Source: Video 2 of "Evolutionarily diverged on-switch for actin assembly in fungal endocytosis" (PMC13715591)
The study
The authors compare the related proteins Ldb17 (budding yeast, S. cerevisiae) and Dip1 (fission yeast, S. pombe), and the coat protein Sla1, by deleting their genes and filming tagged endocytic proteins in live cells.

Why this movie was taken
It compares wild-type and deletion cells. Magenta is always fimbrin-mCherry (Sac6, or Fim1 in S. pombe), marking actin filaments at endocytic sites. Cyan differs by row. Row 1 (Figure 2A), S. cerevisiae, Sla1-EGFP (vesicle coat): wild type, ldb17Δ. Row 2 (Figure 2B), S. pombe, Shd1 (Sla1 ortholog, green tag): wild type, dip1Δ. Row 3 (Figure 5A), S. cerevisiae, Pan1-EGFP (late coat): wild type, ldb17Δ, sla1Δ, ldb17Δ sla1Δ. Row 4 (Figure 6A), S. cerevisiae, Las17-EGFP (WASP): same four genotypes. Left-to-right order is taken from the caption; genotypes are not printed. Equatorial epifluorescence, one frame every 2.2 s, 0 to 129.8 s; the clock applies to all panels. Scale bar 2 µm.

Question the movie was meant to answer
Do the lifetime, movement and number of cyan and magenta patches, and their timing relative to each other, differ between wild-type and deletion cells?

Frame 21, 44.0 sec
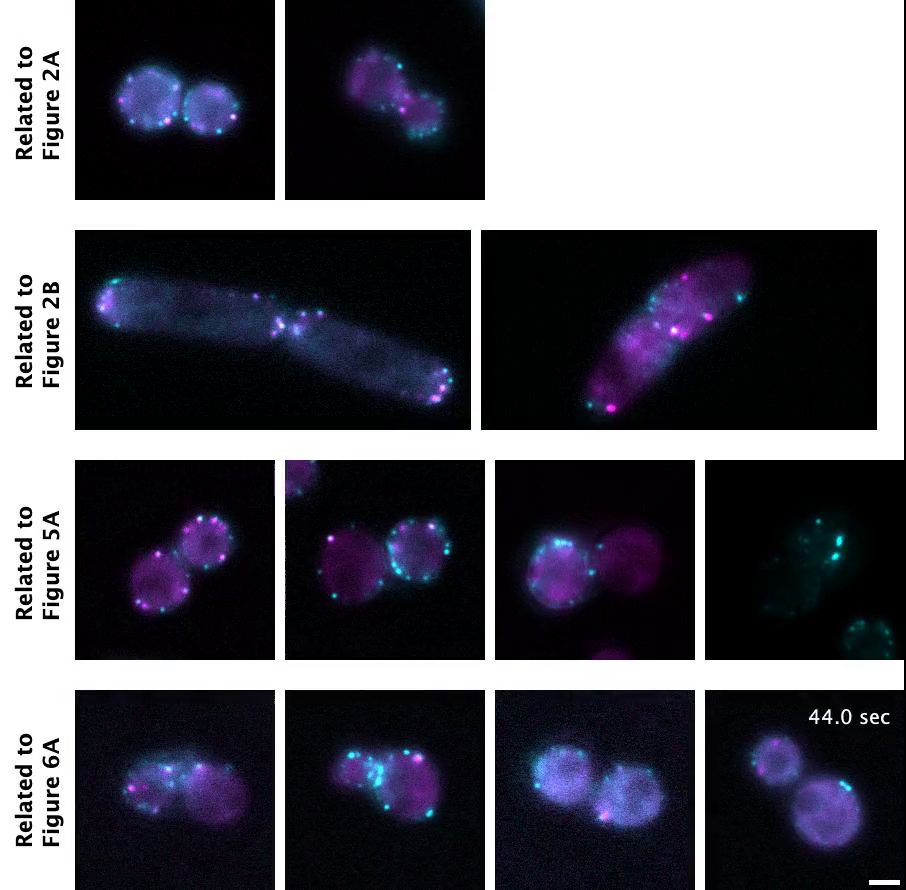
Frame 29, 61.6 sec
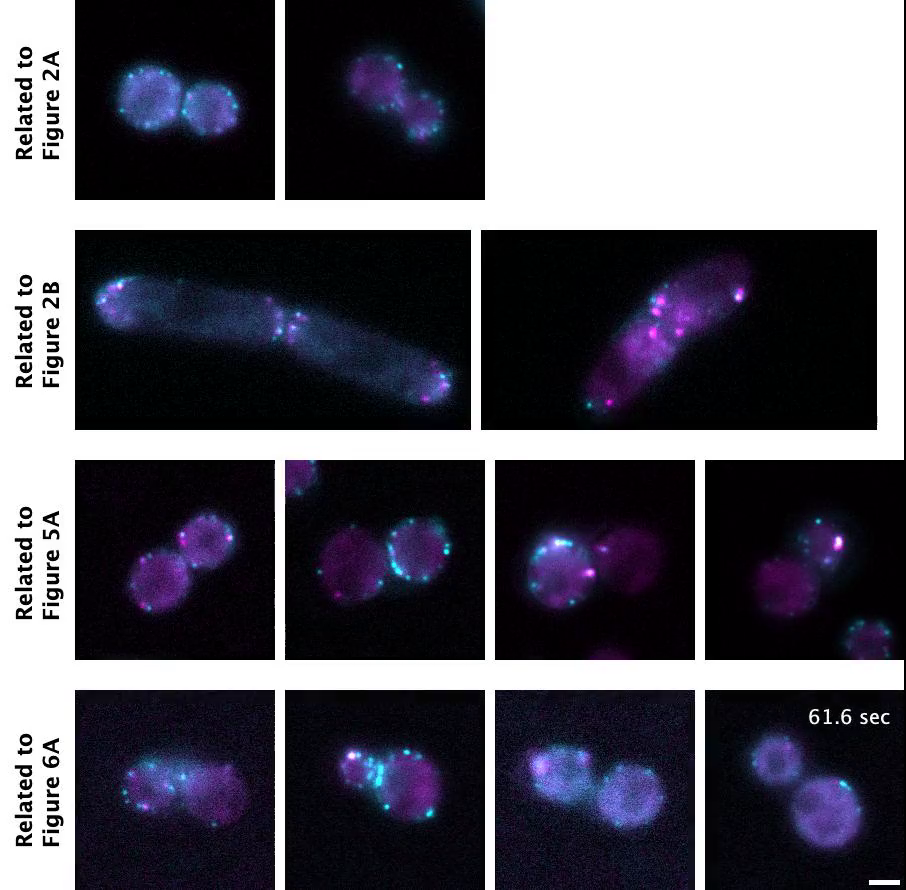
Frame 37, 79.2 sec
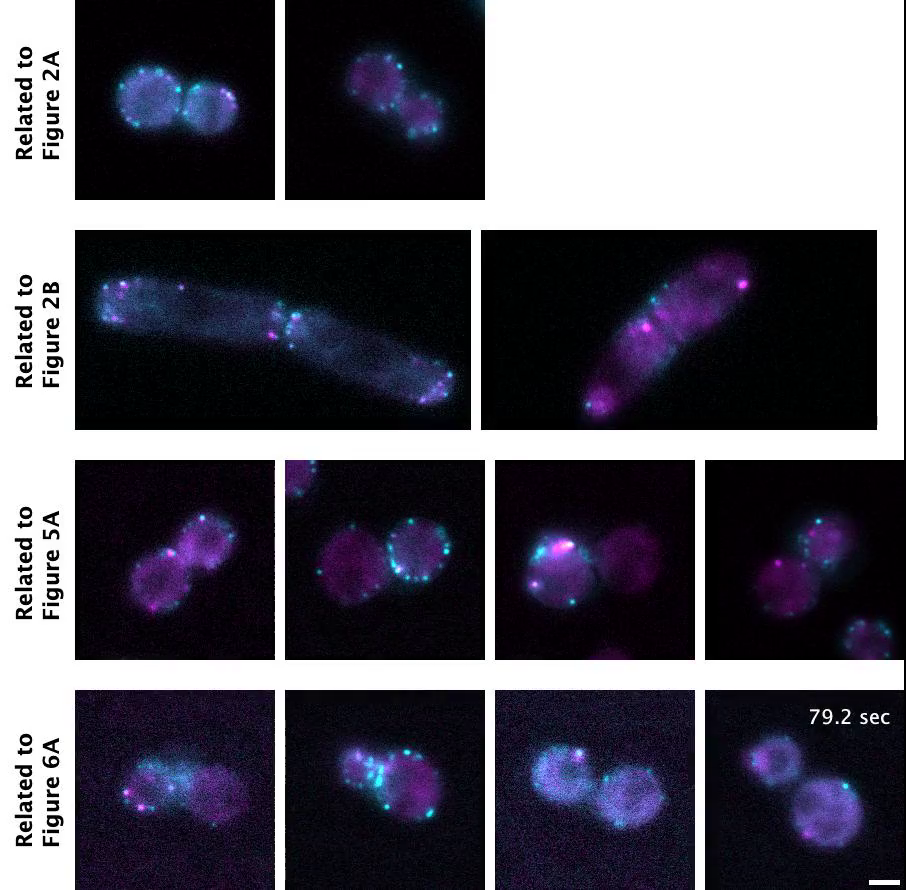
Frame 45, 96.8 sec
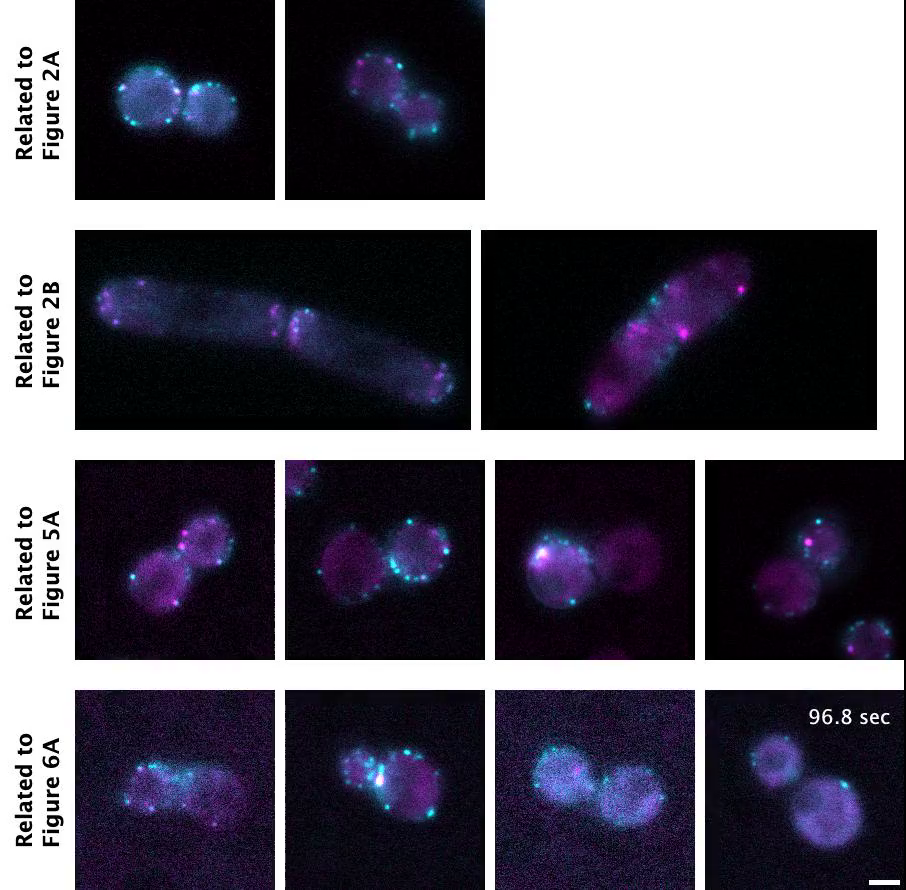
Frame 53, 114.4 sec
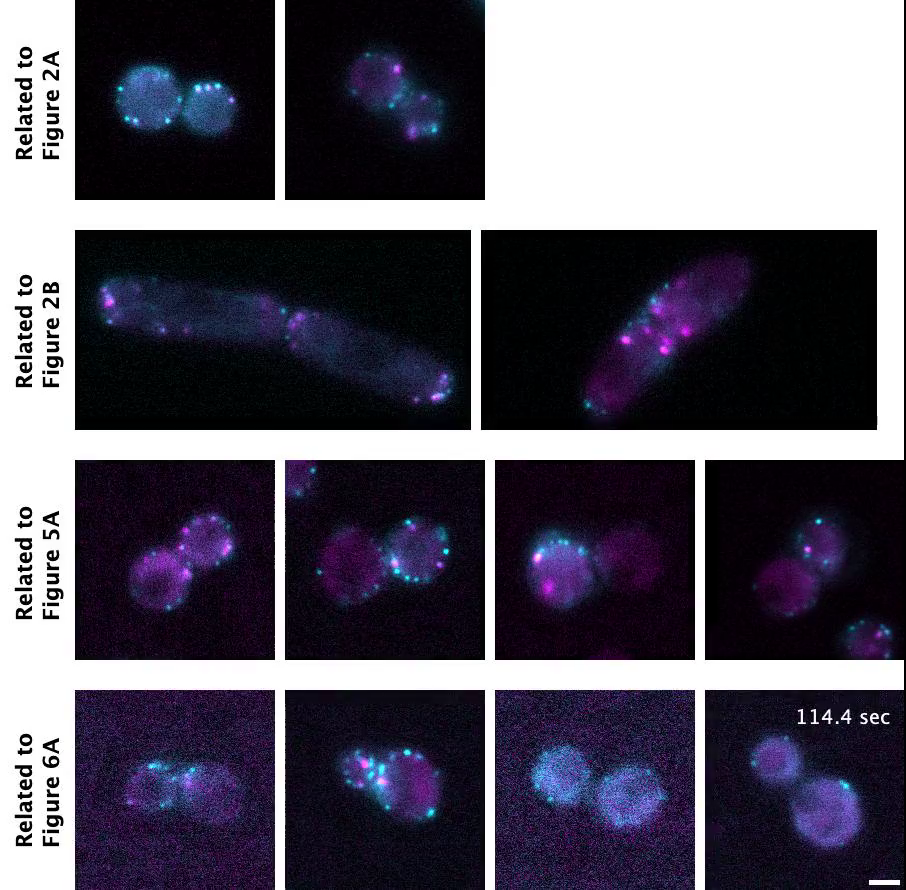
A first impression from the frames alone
Actin sweeps along a stalled Pan1 strip, then the coat behind its starting end fires. Seen: fimbrin lights up one part of the Pan1 strip at about 62-66 s. Its bright front then moves toward the other end over about 20 s, with Pan1 lost behind it. By 83-88 s only a small fimbrin focus is left at the far end, while fimbrin builds on adjacent coat at the opposite end and stays for several more frames. Established: Arp2/3 needs an existing filament, and severed fragments have been proposed as seeds in fission yeast. Inference: when dedicated seeding is weak, a row of primed coats may behave as an excitable line, with each site's filaments starting the next. The direction, and the late firing at the other end, are not explained by the background. Chance order among a few unresolved sites could look the same.

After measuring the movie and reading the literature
Actin lights a crowded endocytic coat in order
In one strip in one yeast cell thought to lack the protein Sla1, actin lit a crowded row of waiting endocytic coats from one end to the other in about 15–18 seconds, but the row had been built in the same order and most nearby actin bursts did not promptly set off their neighbours, so it is unknown whether one site ignites the next.

What would decide cause could not be done here: this is one strip, in one cell, in one movie, and no other movie has this genotype. The one population test came out negative: fimbrin onsets near each other in space were not closer in time than in shuffled timings in any of ten panels, though the detector had no positive control.

The sweep itself is real. A Pan1 strip about 1.1 µm long lies along the top of the cell. Fimbrin rises at its left part at frames 27-28 and at its right end at frames 34-35, roughly 50 nm/s; Pan1 is lost in the same order, frames 34 to 40. The first region is still saturated with fimbrin when the far end lights, so the actin extended or was newly made there rather than sliding. Drift is small and frames are not repeated.

Two facts change the reading. The strip had been built in the same direction, so order of age is a serious rival. Assembly was spread over 15-25 frames, depending on threshold, against about 6 for loss, which is some reason to suspect coupling (inference) because lifetimes in this mutant are highly variable. And the coat that fires 'late' at the other end had already fired at frames 15-20, lost Pan1 and rebuilt; recharging is enough to explain its lateness.

The idea that each site starts the next is not well supported. Prompt neighbour firing was seen in 2 of 6 near contacts that I scored by eye. In this cell it was 1 of 4: the sweep itself, against an earlier burst that left both flanking coats unfired, and a touching coat that fired about 22 s late. In ldb17Δ it was 1 of 2. A faint fimbrin flicker on the adjacent coat also came to nothing. With about three resolved positions, a monotonic order arises by chance 1 time in 3.

The authors already propose that, without the switch, timing appears random and cytoplasmic filaments may act as mother filaments; severed fragments as seeds are discussed in PMC9168731. What is left is one ordered sweep along a contiguous coat, not found in the text read; no source figure could be opened.

Verdict: observation confirmed in one strip; whether actin at one site seeds the next cannot be told. Many sla1Δ strips, scored for firing order against assembly order, would separate the two.

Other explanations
1. Age order, no coupling (33%): firing follows assembly order in 1 of 1 strip. Against: assembly spread is compressed about 2.5- to 4-fold in loss.
2. Chance order of about 3 independent sites (20%): a monotonic order either way has probability 1/3 for three sites, 1/12 for four (arithmetic). The permutation test found no excess of neighbouring onsets in any of 10 S. cerevisiae panels (lowest p=0.16; this panel 39 pairs seen, 44.5 expected, p=0.88). The detector was noisy and had no positive control, so this is weak evidence, but it points away from coupling.
3. One mass drifting or refocusing (5%): contradicted by fimbrin saturated at the start while the far end lights, ordered Pan1 loss and small drift. A diffuse inner mass does move inward.
4. Saturated blur alone (about 2%): strip length exceeds expected blur (inference) and Pan1 loss is ordered.
5. Excitable line in which any burst fires the next coat: spoken against by 4 of 6 contacts, including one touching.

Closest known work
Nearest opened: PMC9168731 (passages). It says dip1Δ sites still start slowly and that cofilin-severed fragments of existing patches are thought to diffuse and seed new sites, citing Chen & Pollard 2013 (not found by search, not read). Same: old actin may start new actin. Left as new: only the ordered sweep along one contiguous coat strip in budding yeast, 1 event, cause untested.
PMC13715591 (source, opened): stochastic mother filaments without the switch; no spatial order in the text read.
PMC7707826 (passages): dip1Δ patches start rarely, then accumulate fimbrin faster; within-patch.
PMC5559269 (keyword search in text, no match; abstract): switch-like Arp2/3 activation at a threshold of WASP/WIP, a non-seeding alternative.
PMC9576739, PMC5511353 (abstracts only): actin at mammalian clathrin lattices and plaques.

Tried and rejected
Drift, duplicate-frame and saturation checks: do not explain the sweep. Permutation test over ten panels: no signal; no positive control, so inconclusive but adverse. Kymographs of other mutants: mixed. A double-mutant bud showed a possible ordered succession and an actin focus beside an unfired Pan1 patch; too ambiguous to score. A ldb17Δ mother neck strip fired at about f43 and f58 in the kymograph, but its numbers were cut off in a check, so not scored; it also looks non-prompt. An earlier statement that the f15-20 burst failed to fire the strip is withdrawn as a near test, since it lay ~1.3 µm away. The first probability (55% coupling) was lowered. Fig. 5 not openable. Video 1 viewed: no suitable genotype.

